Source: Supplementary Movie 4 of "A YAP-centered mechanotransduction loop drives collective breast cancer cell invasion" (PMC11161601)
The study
The authors grow mouse breast tumour organoids (from MMTV-PyMT mammary carcinomas) in 3D gels and test how the transcriptional coactivator Yap and the surrounding Collagen I matrix relate to tumour cell behaviour.

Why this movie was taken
It is a bead displacement assay on luminal organoids (keratin 8 high, keratin 14 negative) carrying a doxycycline-inducible, constitutively active Yap (YAP 5SA). Left panel: - DOX (not induced). Right panel: + DOX (induced). Organoids were embedded in Collagen I (2 mg/mL) with 1 µm red fluorescent beads, which appear to be the yellow spots; the grey image looks like transmitted light, though the paper does not say so. White circles and short lines are drawn annotations that the paper does not explain. Confocal time-lapse, 20x objective, one image every 10 min; printed clock 0.0 to 39.8 h. The methods suggest imaging began after 4 days in Collagen I. Drift was corrected where needed. Scale bars 50 µm; whole field about 1215 x 607 µm.

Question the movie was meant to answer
Do beads in the collagen around the organoids change position over time, in what direction and by how much, and do the two conditions differ?

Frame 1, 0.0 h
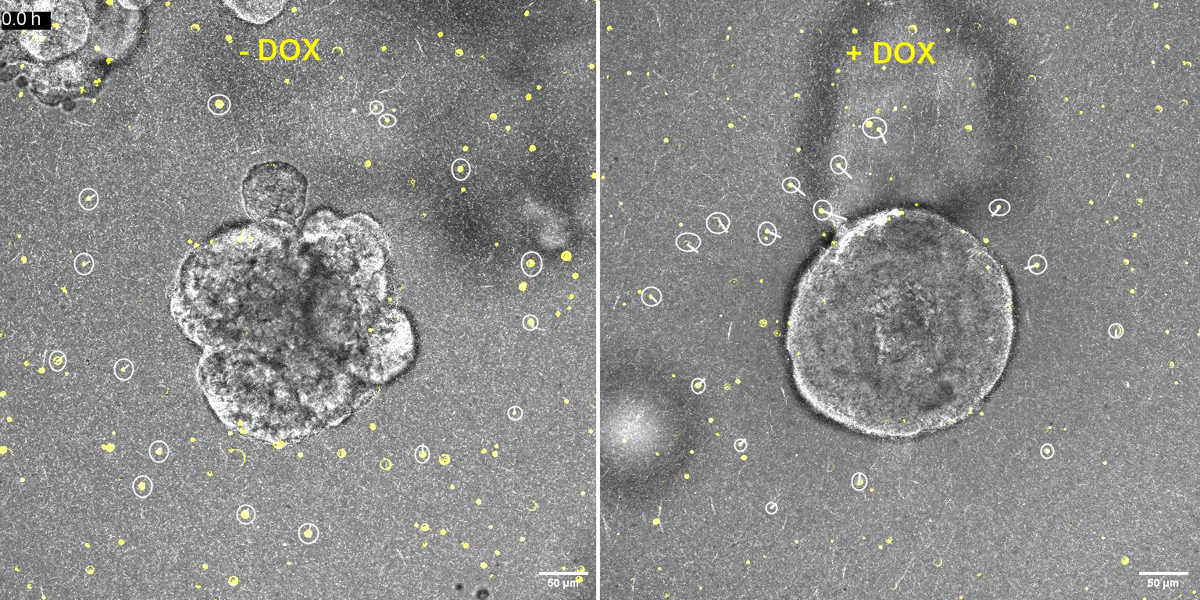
Each organoid is a compact mass of luminal breast tumour cells held together by cell-cell junctions and embedded in a Collagen I network. In cells like these, actomyosin tension reaches collagen through integrins, so contraction pulls the fibres inward, whereas growth pushes the matrix outward. Beads trapped in the mesh report the net effect. Yap normally shuttles in and out of the nucleus under Lats kinase control; Yap 5SA lacks the Lats phosphorylation sites, so it stays active and, in other cells, drives TEAD-dependent genes for cytoskeleton, adhesion and matrix. The experiment asks whether switching it on changes how luminal cells load the collagen.

At 0 h both organoids are cohesive, with no cells dispersing into the gel. The uninduced organoid is lobed, with a small rounded cluster against its upper edge. The induced one is nearly spherical and smooth-edged, as expected of a mass under even surface tension, except for a small point at its upper left that may be an early protrusion or matrix attachment. With one organoid per condition, this shape difference may be ordinary variation. Beads surround both, but a single frame cannot reveal force. Many drawn lines point toward the organoids and look longer with DOX; they probably mark later displacement, which the coming frames must test.

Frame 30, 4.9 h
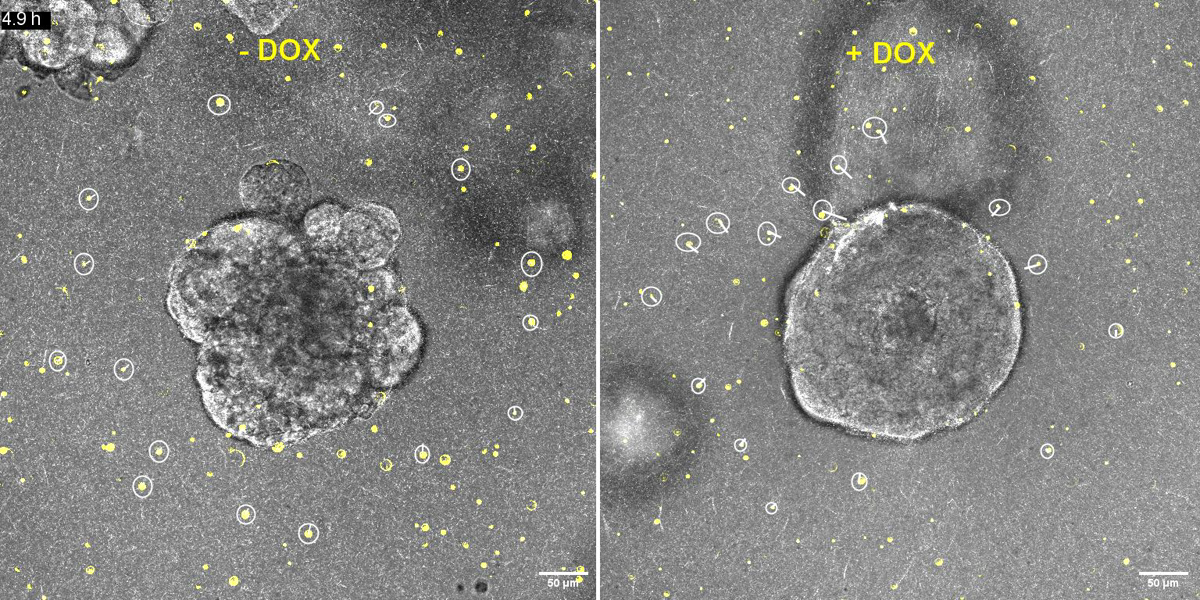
Over these five hours both organoids grow, and the Yap 5SA cells already begin to pull on the collagen. In the uninduced organoid, luminal cells rearrange while staying cohesive: its projected area rises by roughly 8%, the upper-right lobe rounds into distinct buds, and the upper-left lobe rises around the base of the attached cluster, which broadens by several micrometres. Shifts in adhesion and cortical tension, with proliferation, could produce this. Beads below and beside the organoid move about a micrometre or less, whereas two above it shift 2 to 3 µm outward, toward neighbouring organoids.

The Yap 5SA organoid widens by about 5%, mostly on its right, and its upper-left flank flattens beside the bright point. The bead next to that point moves about 5 µm inward and others on that side 2 to 4 µm, while beads elsewhere move about a micrometre, and up to 2 µm outward at the right flank. Growth alone should push nearby matrix outward, so local traction beginning at an attachment site is the better explanation. The long drawn lines still describe displacement that has mostly not happened yet.

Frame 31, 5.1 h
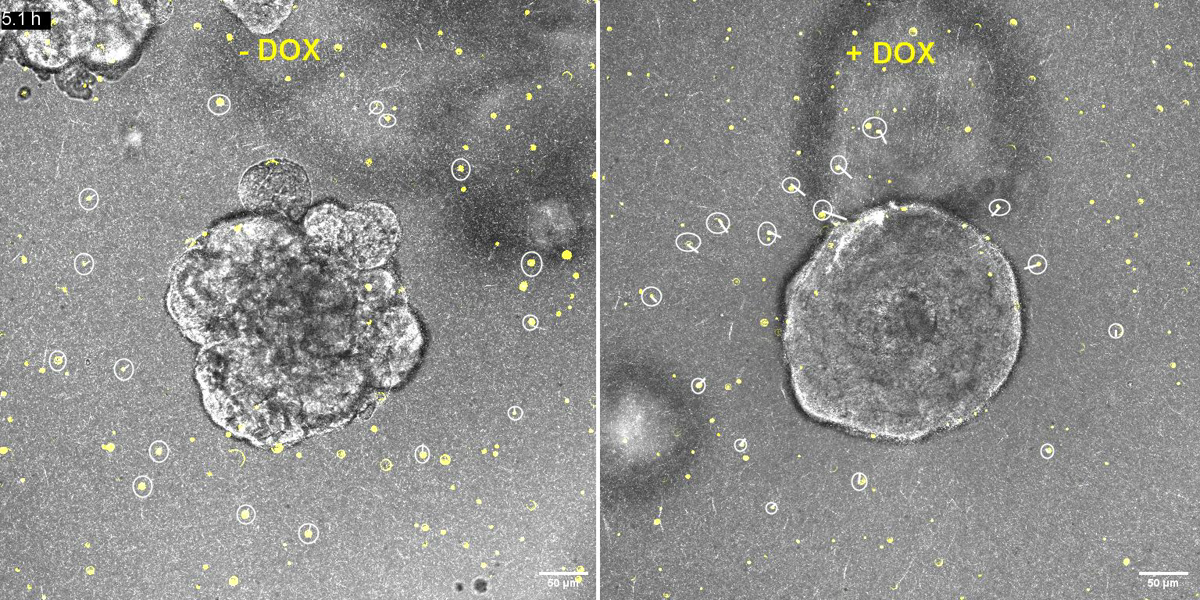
Neither organoid measurably changes how it loads the collagen in this single ten-minute step: the circled beads stay put in both conditions, and the Yap 5SA organoid keeps its outline, flattened flank and bright upper-left point. Any traction there is either steady or building too slowly to see at this interval. That is reasonable for a cohesive mass straining a fibrous gel, where displacement would probably accumulate over hours.

The uninduced organoid's lobes and attached rounded cluster suddenly look crisper and coarser in texture, but they keep their positions and neighbours. Out-of-focus objects and bead profiles change at the same moment, so a small focus shift explains this better than rapid cell rearrangement. It also tempers my earlier note: some of the apparent deepening of clefts between buds could reflect which optical section was sampled, so remodelling needs to persist across later frames.

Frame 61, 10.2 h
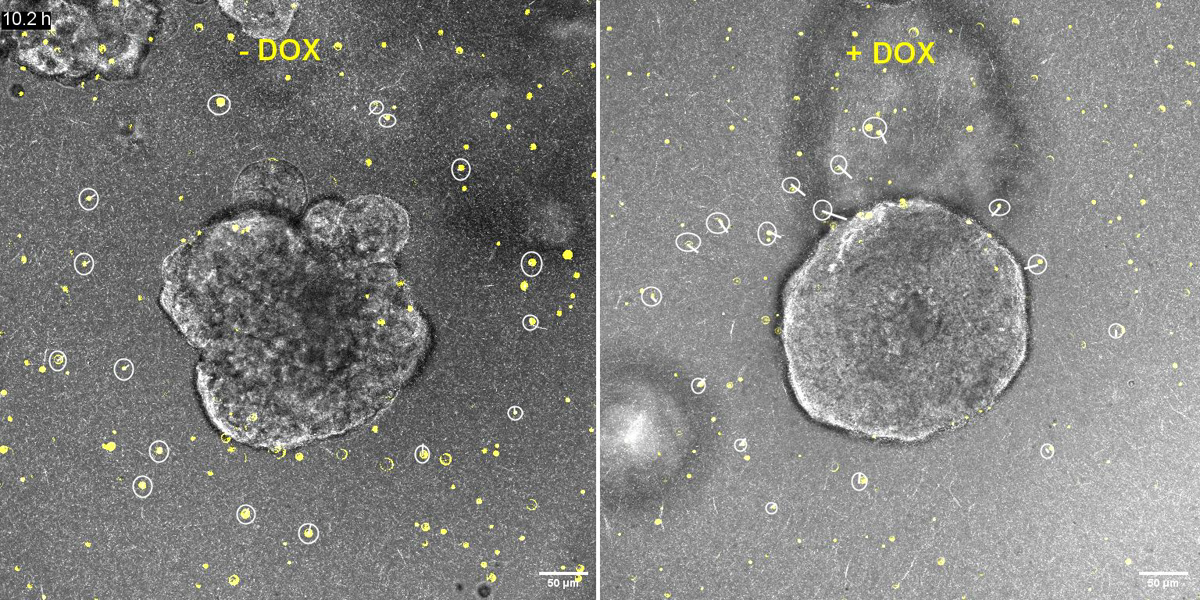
The uninduced luminal cells keep growing and remodelling as a cohesive tissue without clearly dragging the collagen along. Its area rises by a further 8% or so, the lower and right lobes blend into a smoother margin, the left cleft persists, and the upper-right buds reach slightly farther out. Cell intercalation, tissue surface tension and proliferation could merge lobes this way. The attached cluster fades, at least partly through focus, as the lobe beneath it rises. Because most clefts did not keep deepening, my earlier description of progressive budding holds at most for the upper-right lobe. The circled beads show no consistent inward displacement.

The Yap 5SA organoid widens by another 5%, mainly on its right side, where the nearest bead has been pushed about 2 µm outward once a small shift shared by the whole gel is allowed for. On the opposite, flattened flank the bead beside the bright point is pulled a further 3 µm or so inward, about 8 µm since the start. Growth and traction therefore act together at different sites: ten hours in, the pull is real but local, with no organoid-wide contraction.

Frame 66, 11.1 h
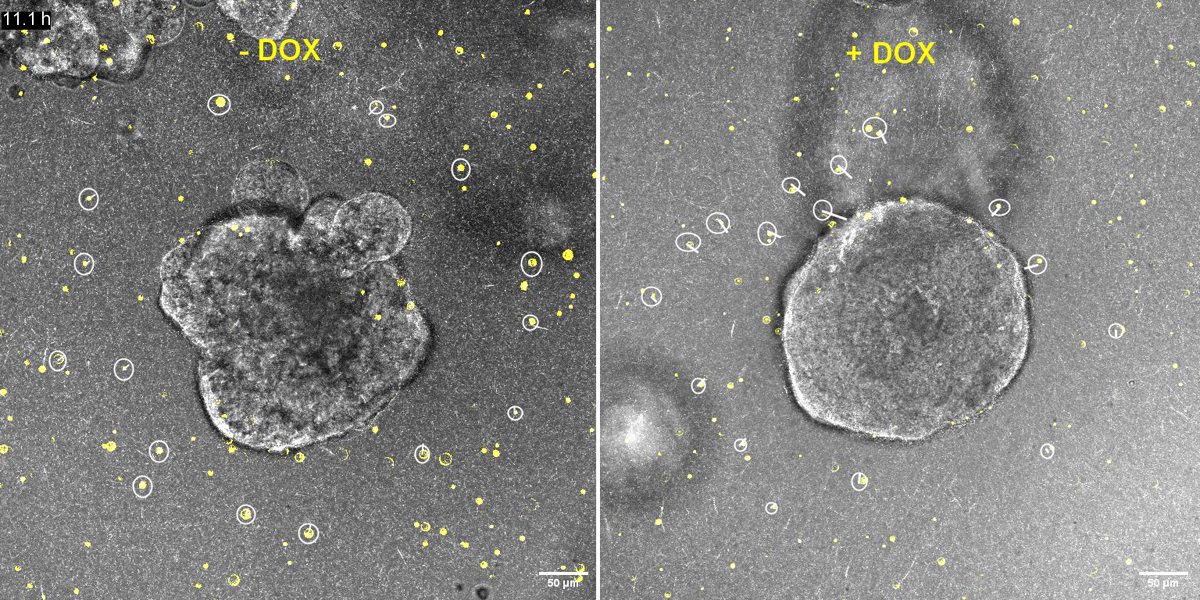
Neither organoid clearly adds to its load on the collagen over this hour. The circled beads stay put to within about a micrometre in both conditions, including those near the flattened upper-left flank of the Yap 5SA organoid, whose width and outline also hold. The beads at that flank do not relax back from their earlier inward shift, so the cells probably keep the fibres under tension, balanced by the network's elastic resistance. Some of the deformation may also have become permanent: in human mammary organoids, most of the collagen deformation made by pulling cells remains after actin is disrupted (PMC8115695). The beads cannot tell these apart.

The uninduced luminal cells also keep their lobes, left cleft and upper-right buds in place. The rounded cluster on the upper edge becomes distinct again, along with the cleft beside the buds, while bead profiles change without the beads moving sideways. This favours a small focus change over new cell rearrangement, and means the cluster's earlier fading was not tissue loss or merging.

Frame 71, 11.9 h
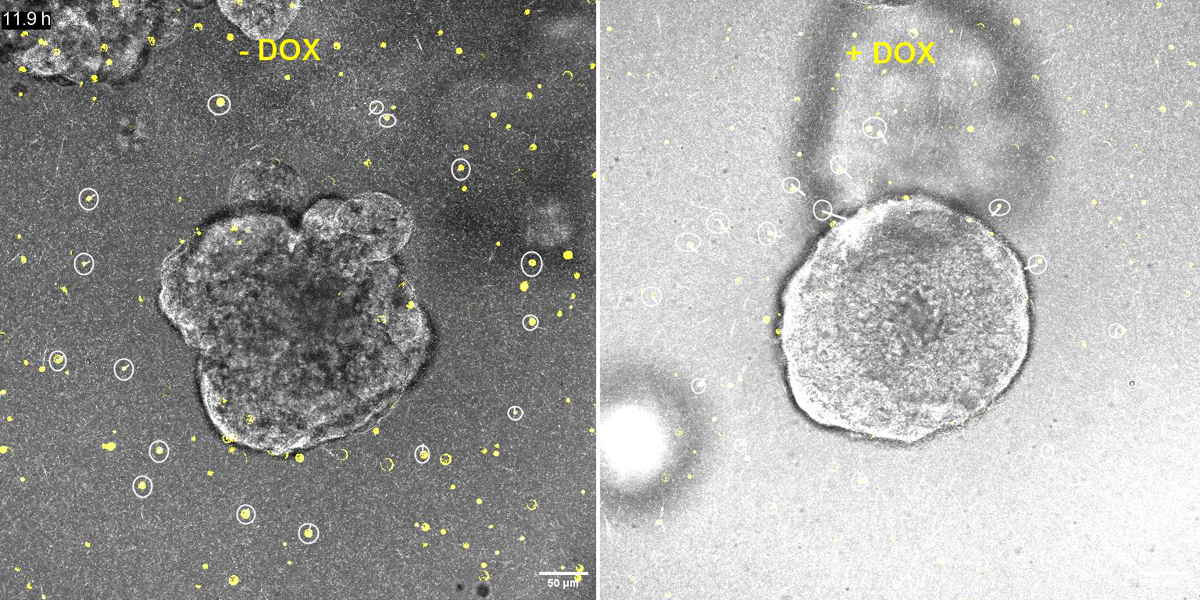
Neither organoid visibly changes its grip on the collagen over these 50 minutes. The Yap 5SA organoid remains a cohesive mass with the same width and flattened upper-left flank, and the beads that can still be followed, including those against its left margin, hold position. Its cell-free gel brightens as abruptly as its tissue, within one ten-minute step, so the lost bead contrast reflects imaging rather than collagen degradation or beads being carried away. Its lower margin looks slightly more angular, but that appears with the same jump, so it is weak evidence for a new protrusion or attachment.

The uninduced luminal cells keep their lobes and left cleft, and their surrounding beads stay put. The attached cluster dims and the upper-right buds overlap more, again probably a focus change. The Yap 5SA cells still hold the inward displacement built up at the upper-left flank, so their local traction looks steady; contraction around the whole organoid remains unproven.

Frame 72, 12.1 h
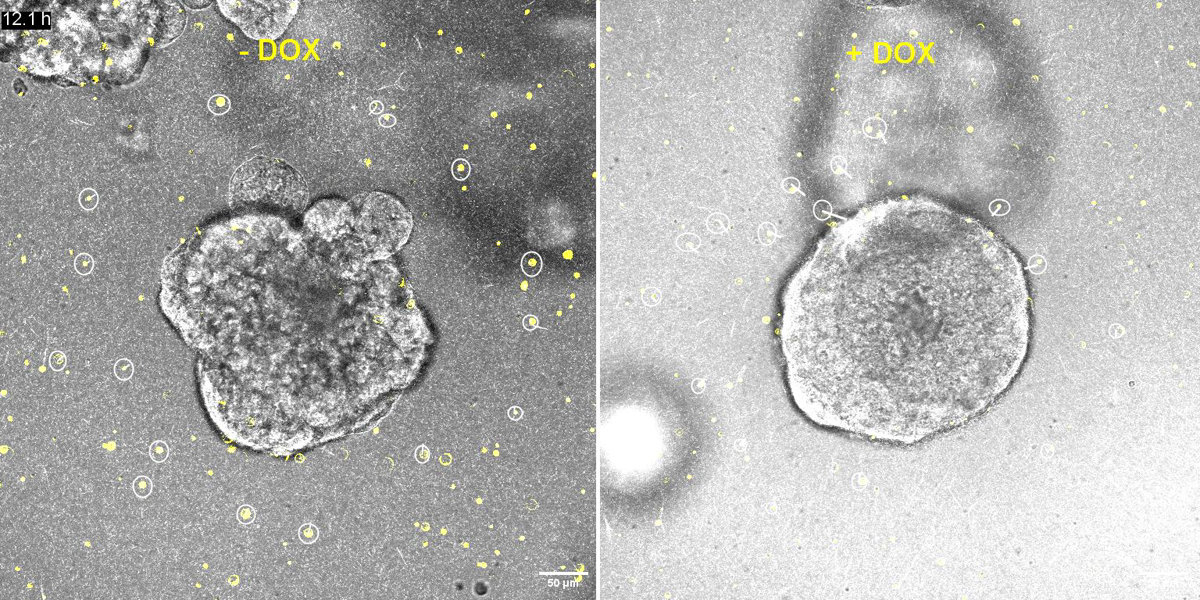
Neither organoid measurably changes its shape or its pull on the collagen in this ten-minute step. Around the uninduced luminal cells, the circled beads keep their places relative to the organoid margin, and the left cleft and lower lobe hold their outlines. The attached cluster and the two upper-right buds become distinct again, while the tissue interior turns coarser. Cells could not plausibly rebuild junctions across the whole mass this fast, and the cell-free gel brightens with them, so a focus and illumination change explains it. The cluster's repeated return suggests the buds and cluster remain separately rounded groups, each probably held by its own cell-cell adhesion and cortical tension, even as the cluster slowly broadens against its parent.

The Yap 5SA organoid keeps its width and bright, flattened upper-left flank, and nearby beads stay where they have been pulled. Its lower margin looks less pointed again, which weakens the earlier hint of a new attachment there. At 12 h its pull is still concentrated on the upper-left side, with no organoid-wide contraction.

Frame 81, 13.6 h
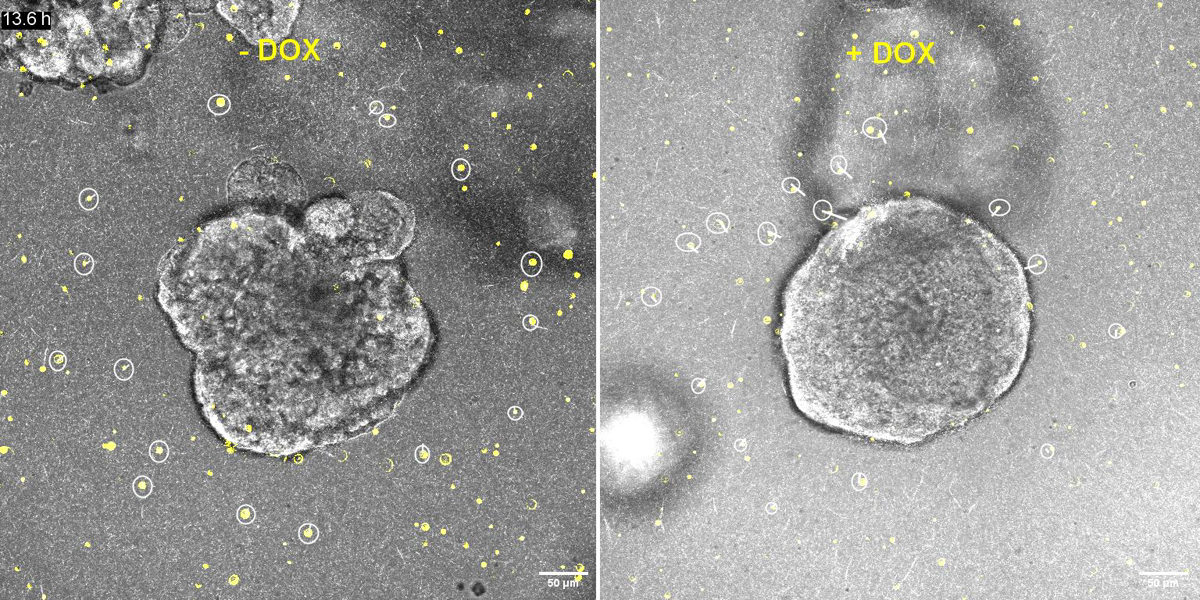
The uninduced luminal cells keep enlarging and reshaping their own tissue without visibly straining the gel. Over 90 minutes the right flank below the upper-right buds fills out slightly, so its notches blend into a smoother margin, while the outer bud ends only a few micrometres farther out. Gradual cell intercalation under tissue surface tension could do this, though shifting focus makes such a small change uncertain. The left cleft and attached cluster persist, and the circled beads hold position, so any forces behind the remodelling are probably borne mainly by cell-cell junctions.

The Yap 5SA organoid keeps its width and bright, flattened upper-left flank. As gel brightness falls, previously washed-out beads reappear within or just inside their circles, supporting the earlier view that collagen and beads were not lost. Those on the upper-left side show no clear new movement but remain displaced inward, about 10 µm for the bead at the margin and roughly 4 to 6 µm for most others, part of which is a shift shared by the whole gel. Local traction has therefore been sustained, while beads below and to the right still show no clear inward pull.

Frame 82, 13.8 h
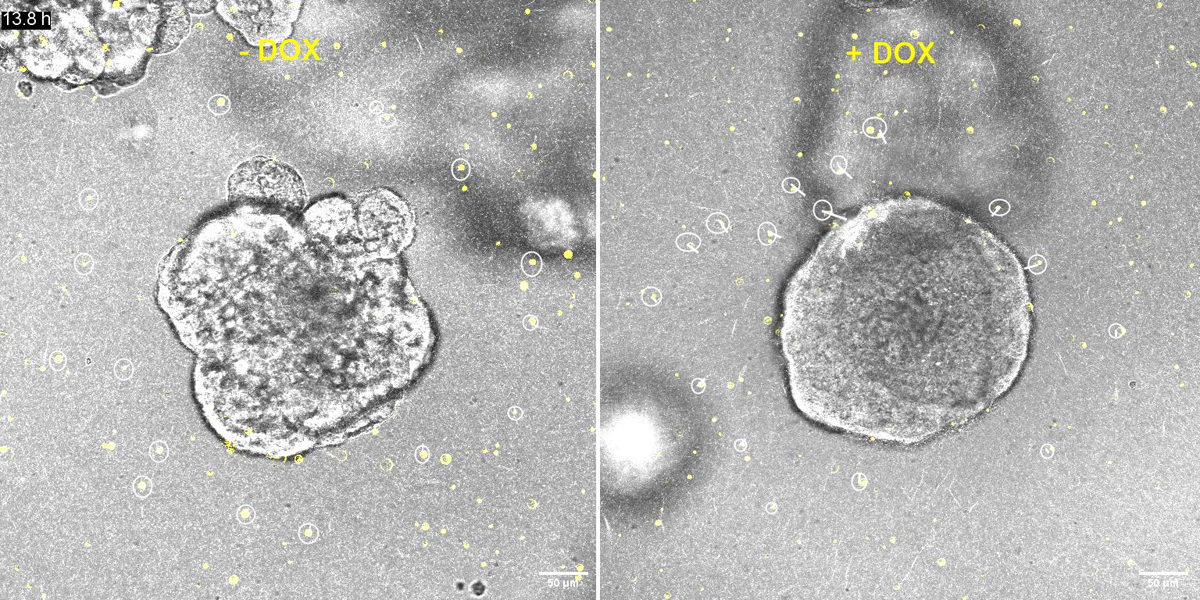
Neither organoid measurably changes how it loads the collagen in this ten-minute step. Around the uninduced luminal cells, the circled beads keep their positions to within about a micrometre, including those facing the left cleft, and the cleft itself holds its outline. The tissue turns coarser, and the attached cluster and upper-right buds sharpen into separate rounded masses, while the cell-free gel brightens too. That again points to focus and illumination rather than junctional rearrangement.

The outer bud and the flank below it look more separately contoured again, so the filling-in I described at 13.6 h was probably at least partly a focus effect. The cluster and buds still appear to be stable groups of cohesive cells.

The Yap 5SA organoid keeps its smooth, rounded margin and bright, flattened upper-left flank, and the beads beside that flank stay put. This adds no evidence for Yap-driven contraction, and a single step this short could not exclude slow traction.

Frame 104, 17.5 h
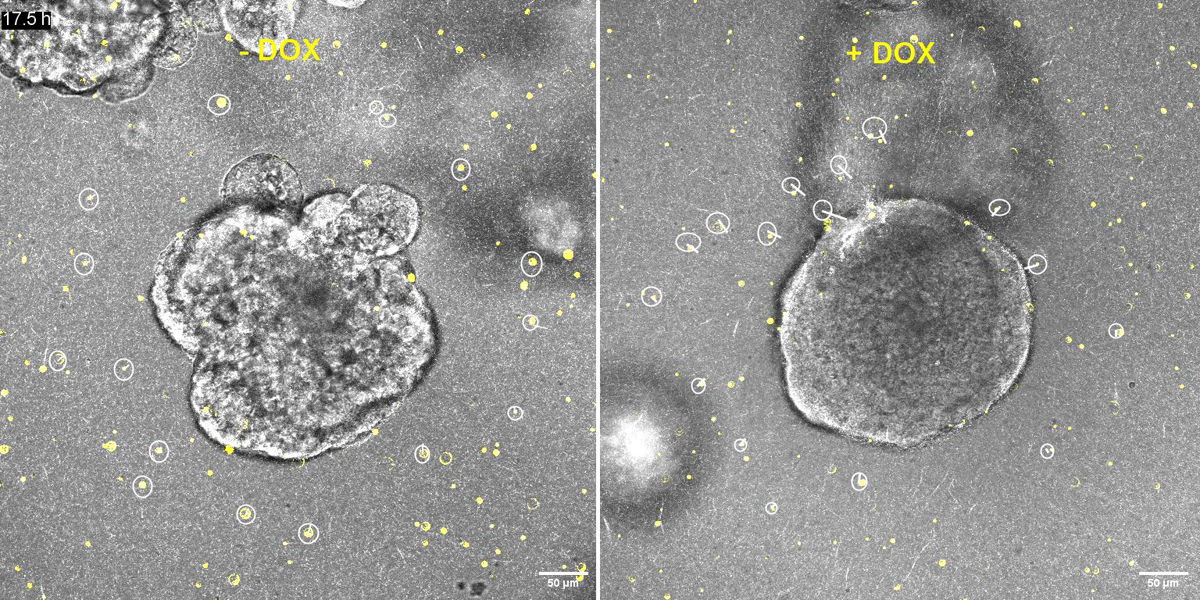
The uninduced luminal cells keep remodelling as a cohesive tissue. The outer upper-right bud gradually broadens over its inner neighbour, and the cleft between them becomes hard to follow, while the notch below sharpens. Because this builds over several hours, real bud growth or coalescence is now more likely than focus alone, revising my 13.8 h view of these buds as stable. Cells may be intercalating or dividing, with cortical tension rounding the enlarged bud, though no division is resolved. The upper-left lobe also bulges a few micrometres farther out beside the persistent left cleft. Beads facing the enlarged bud hold position, so its reshaping puts little detectable strain on that gel.

The Yap 5SA organoid keeps its width while collagen above it is drawn in. Beads between its upper-left margin and the out-of-focus organoid overhead move roughly 7 µm toward it over these four hours, the fastest displacement so far, and bright material now reaches the uneven margin there. Traction along fibres linking the two organoids would fit, although the neighbour could instead be pushing. Beads to the left, below and to the right gain only about a micrometre, so contraction is still uneven.

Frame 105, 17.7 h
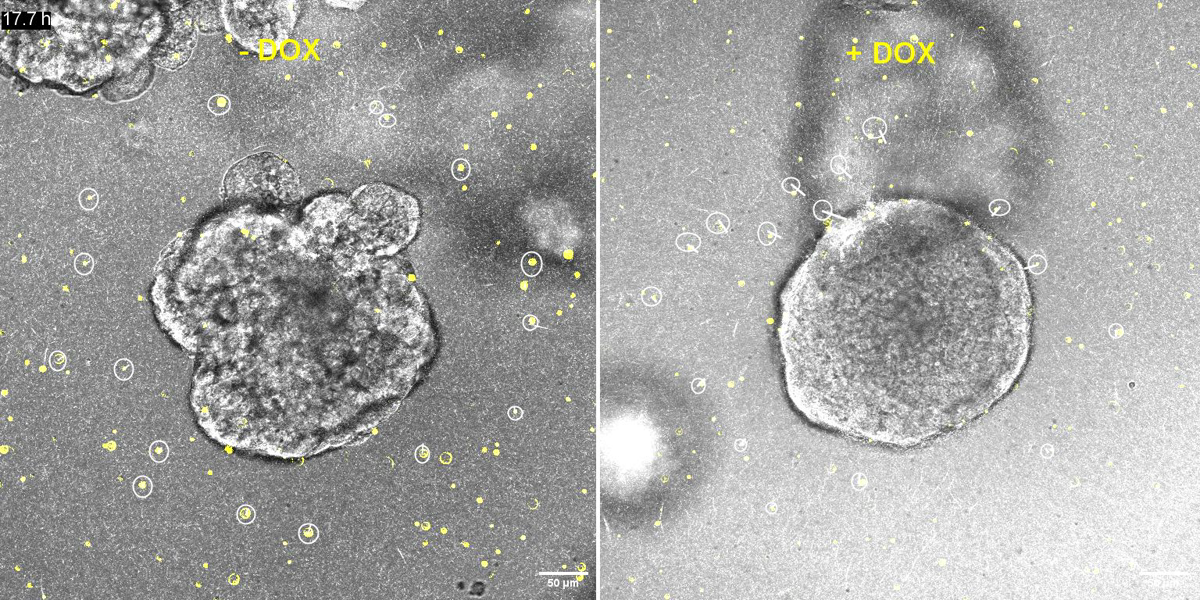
Neither organoid measurably changes its load on the collagen in this ten-minute step. Around the Yap 5SA organoid, the beads that can still be followed hold position, including those close to its right margin. Fine streaks in the gel below it, probably collagen fibres, also stay roughly in place, so there is no sign of fibre alignment within this step. The cell-free gel brightens strongly on that side, so the faded beads there reflect lost contrast rather than matrix breakdown. Bright material still reaches the uneven upper-left margin, making that site persistent, and the beads drawn toward it over the previous hours keep their new positions rather than springing back.

The uninduced luminal cells keep their left cleft, bulging upper-left lobe and attached cluster. The outer upper-right bud looks more separate from its inner neighbour again as tissue texture coarsens, which weakens the coalescence I suggested at 17.5 h; two adhering but distinct buds remain likely.

